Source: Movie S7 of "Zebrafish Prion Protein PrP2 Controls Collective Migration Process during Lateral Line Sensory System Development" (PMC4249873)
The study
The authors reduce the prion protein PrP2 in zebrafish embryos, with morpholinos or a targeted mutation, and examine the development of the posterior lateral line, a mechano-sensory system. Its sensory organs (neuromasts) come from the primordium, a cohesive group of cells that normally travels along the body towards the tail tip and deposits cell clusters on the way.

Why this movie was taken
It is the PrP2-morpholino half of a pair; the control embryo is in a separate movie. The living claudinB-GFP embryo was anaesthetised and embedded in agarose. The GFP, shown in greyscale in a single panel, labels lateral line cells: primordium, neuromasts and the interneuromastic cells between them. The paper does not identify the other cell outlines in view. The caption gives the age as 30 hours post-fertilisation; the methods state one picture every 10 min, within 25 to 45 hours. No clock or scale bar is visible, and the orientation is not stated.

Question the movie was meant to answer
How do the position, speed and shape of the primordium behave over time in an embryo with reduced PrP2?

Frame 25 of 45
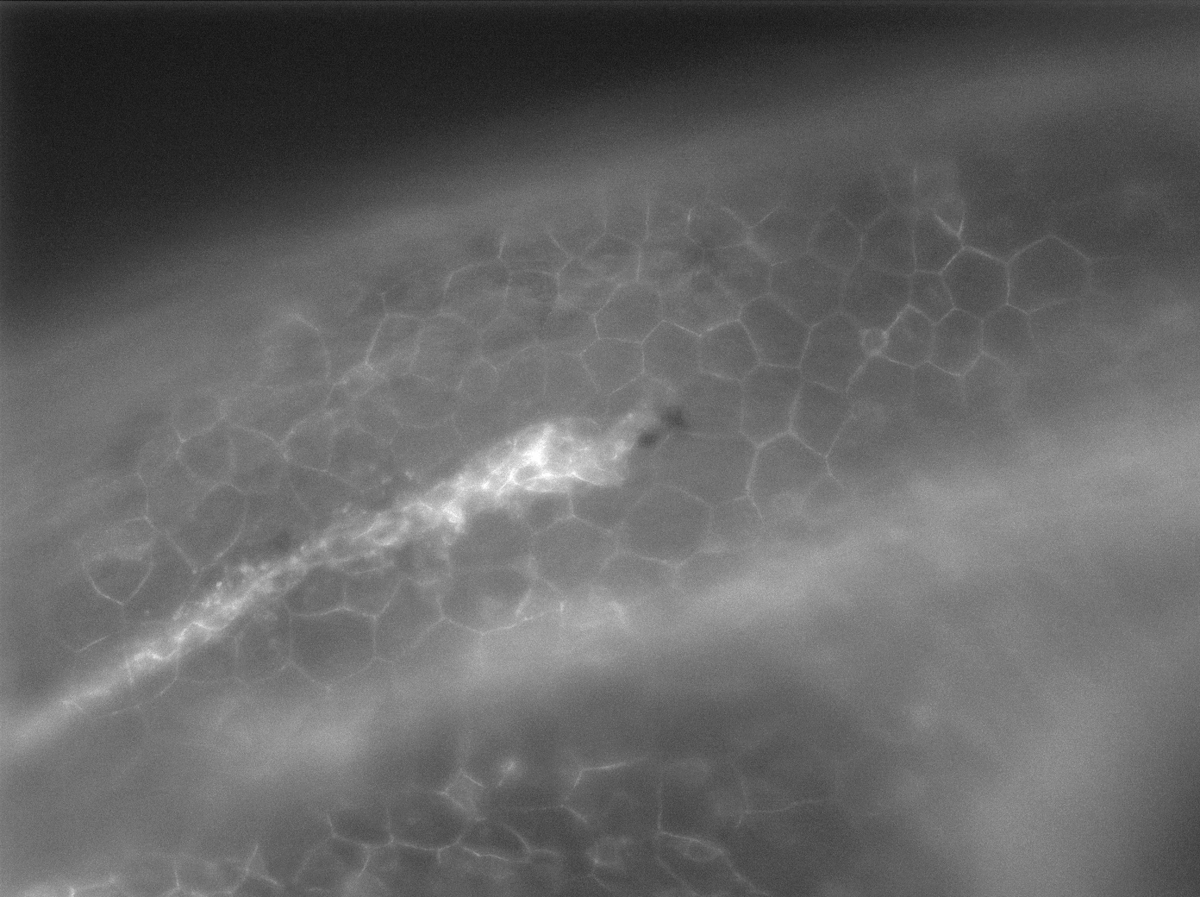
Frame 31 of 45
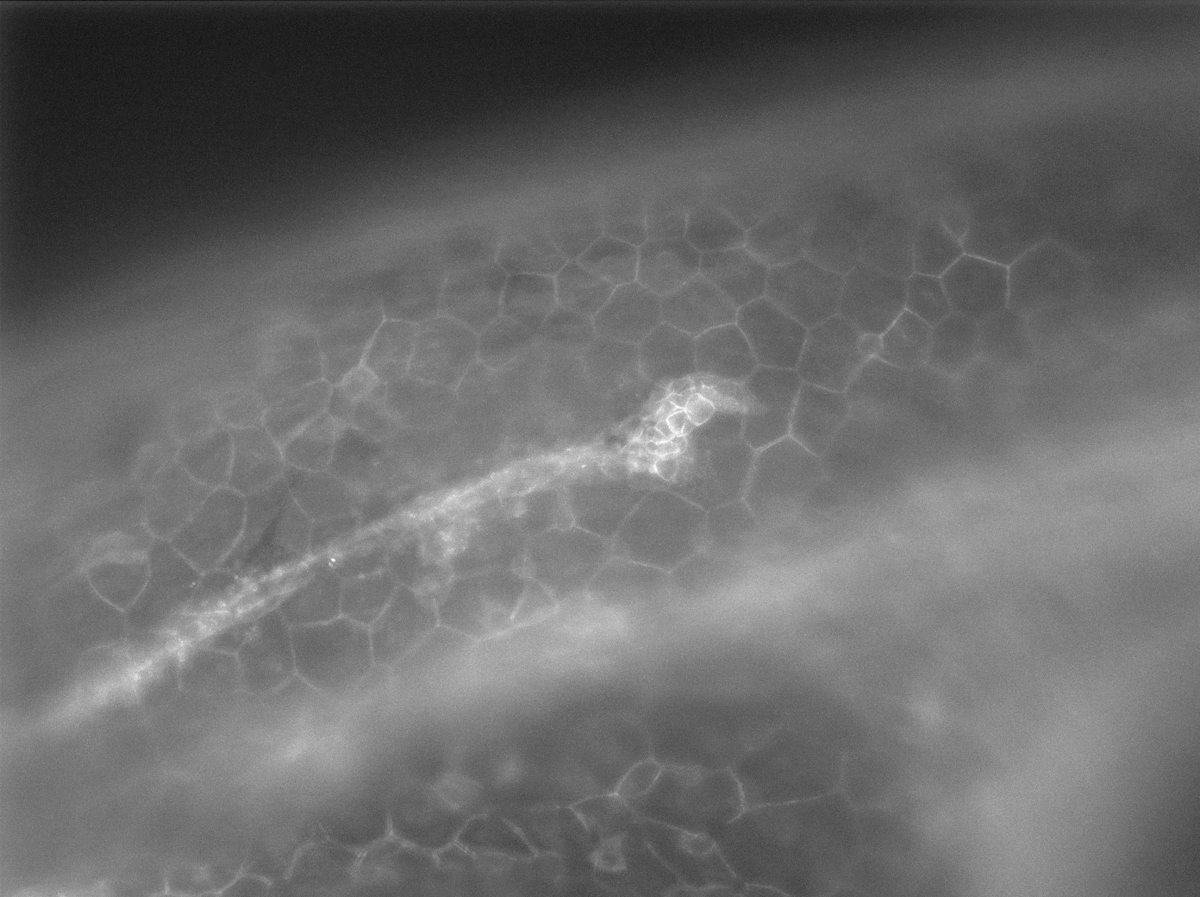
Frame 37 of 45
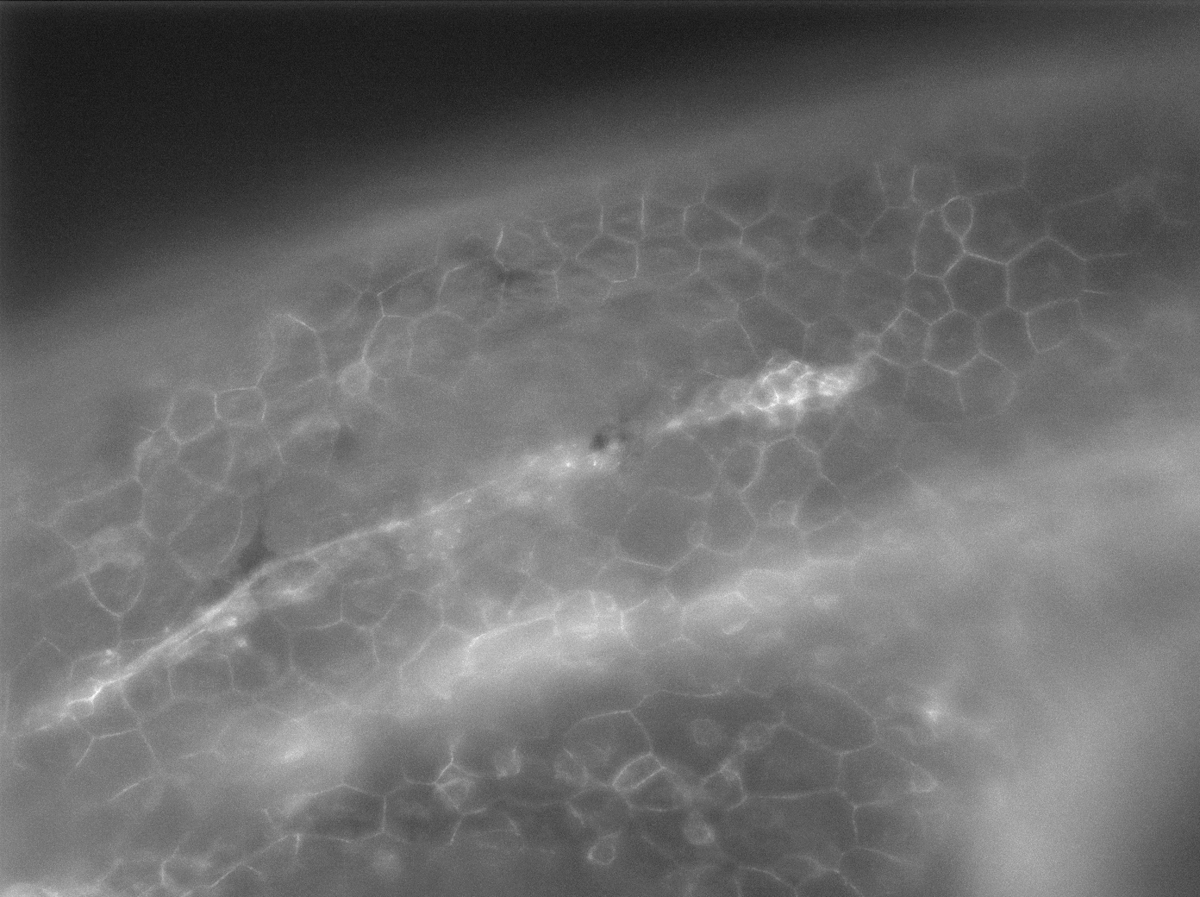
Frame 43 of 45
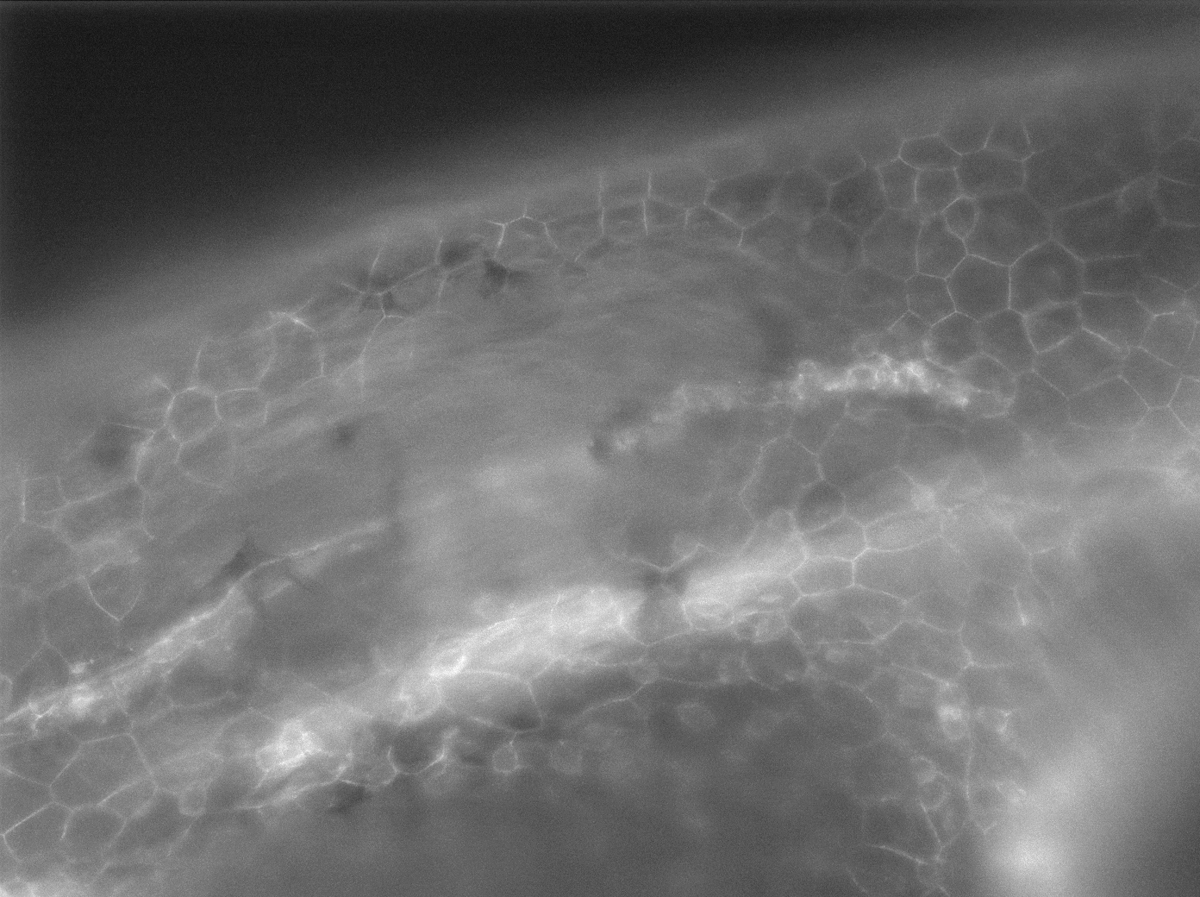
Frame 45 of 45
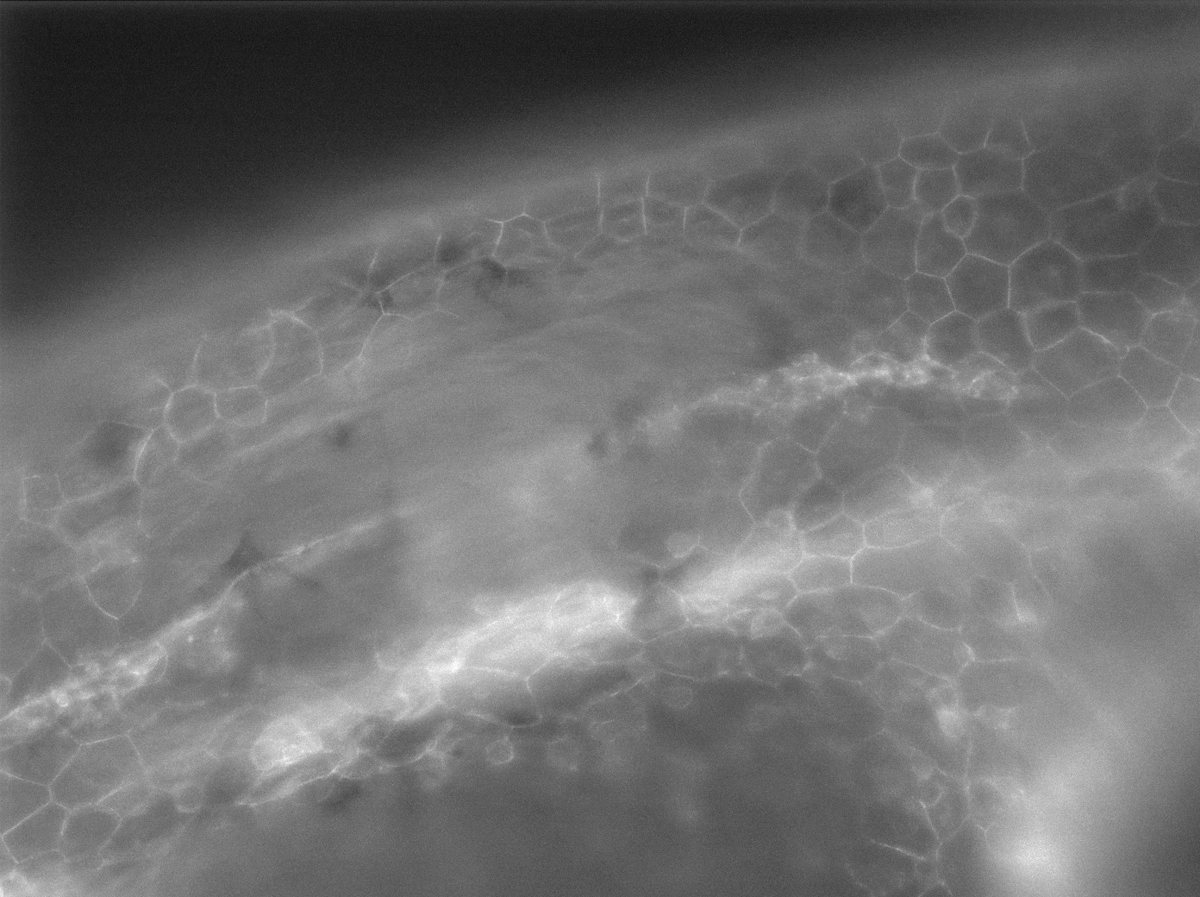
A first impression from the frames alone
The rear trail may recoil backward as the link to the head thins. Seen: a bright clump in the rear trail shifts backward by roughly two-thirds to one skin-cell width between about frames 33 and 37, while a distinctive skin cell just above it stays almost fixed. In the same frames the link beside the pigment becomes faint. Inference: the cord may have been under tension, and its rear part may have relaxed when the coupling weakened. This is independent evidence on whether the faint stretch in the notes is a real loosening or a focus effect. Alternatives are active rearward crawling, brightening of a different cell, or relaxation without rupture. Clump identity was judged by eye across skipped frames.

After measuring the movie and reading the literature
Apparent rear-trail recoil is mostly shifting focus
In this one embryo, the patch that seemed to spring backward is mostly a focus change, and the small real shift at the rear of the trail is shared by the skin below it, so the movie does not show that a stretched cord snapped back.

The first reader saw a bright clump in the trail slide rearward in frames 33-37, while a V-shaped skin cell stayed still and the link to the head faded, and suggested that a tensed cord relaxed. The deciding tests, such as stacks through focus, nuclear tracks or a laser cut, cannot be run here, and only one morphant embryo was filmed.

The clump is not a traceable object. In frames 29-35 it is a blurred glow; at frame 36 sharp membranes appear there. The peak of the glow runs rearward mainly in frames 30-34 and goes forward across 33-36, while the rear limit of sharp texture jumps leftward after frame 35. A moving focus front would look like a sliding clump.

A smaller movement is real. In frames 36-40 the rear trail shifts 16.5 px in 2 of 2 boxes, about a fifth of a skin cell. Skin below it shifts rearward in 12 of 12 boxes, by 10-19 px; skin above, where the reference cell lies, is nearly still in 9 of 9. At the reported place the trail therefore has no measured motion of its own. The skin shift reaches about 170 px below the cord and fades towards the right of the field, so it is regional. Its cause is untested.

Some measurements go against this reading. Two ventral boxes move forward 7-9 px in the blurred frames 33-36 while the trail stays put. Farther forward the trail lags the skin at two positions, and at three mid-trail positions it appears to move back 8-10 px more than the skin. That last pattern, nearer the link, is where recoil should be greatest. But matches there are poor, direct and chained tracking disagree, and the area is going out of focus. I keep recoil at about 7%.

The fading link does not settle the matter. Its contrast halves as skin above blurs and rim skin sharpens, which fits defocus, yet skin just below stays sharp. An intensity test meant to separate blur from thinning failed its own check.

In the control, a neuromast first moved forward beyond its surroundings and then back with them, so even control trails are not fixed.

The source paper's passages and Figs 1-6 report no recoil. Passages in PMC12190344 model tension within the primordium, not recoil of the trail. What is established here is ordinary: a focus effect and a shared tissue shift.

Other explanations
Elastic recoil as the link weakened (about 7%). For: apparent 8-10 px rearward excess in 3 of 3 mid-trail boxes, on the side nearer the link, where recoil should be largest; link fades. Against: no excess at the reported rear place (2 of 2), lag at x=160 and 210, poor and contradictory matches in the mid trail, motion over about four frames.
Relaxing cord dragging ventral skin (about 4%). For: ventral, not dorsal, skin moves. Against: the skin shift reaches about 170 px from the cord; it is flat with distance at x=160, falls from 16.5 to 10.2 at x=110 and is uneven at x=60.
Active rearward crawling (about 3%). Same mid-trail excess for; no excess at the rear against.
True thinning of the link without recoil (about 4%). For: sharp skin just below. Against: skin above blurs too.
Whole-frame drift as sole cause: excluded by dorsal skin, still in 9 of 9 rear boxes.

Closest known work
Nearest opened: PMC12190344 (passages). Same: tension along the primordium when leading and trailing cells differ in speed, inferred and modelled with breakable links. Differs: no recoil of a deposited trail in the passages read. Nothing established here is left as new.
PMC7688310 (passages opened). Same: primordium cells contact overlying skin. Differs: no interneuromast recoil in the passages read.
PMC13405218 (not opened; search entry only): published version of the first.

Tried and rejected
Kymograph along the cord: rearward streaks, but skin edges slope the same way. Windowed correlation: recovers synthetic 10 and 20 px shifts but is erratic across focus steps, and the synthetic test has no focus change. Direct 36-to-40 template matches on the trail: jump to false positions at x=60, 110, 160 and 310 (+20 to +30), so chained tracks were used. The V-shaped cell as sole reference: skin on the other side moves. Flank-subtracted intensity: fails its positive check. My first report said the skin shift does not fade with distance from the cord, on boxes all at similar distance, and misnumbered one list by a frame; both corrected. First registration call failed on a software argument. Frames 30-31 are nearly alike, so spacing may be uneven.

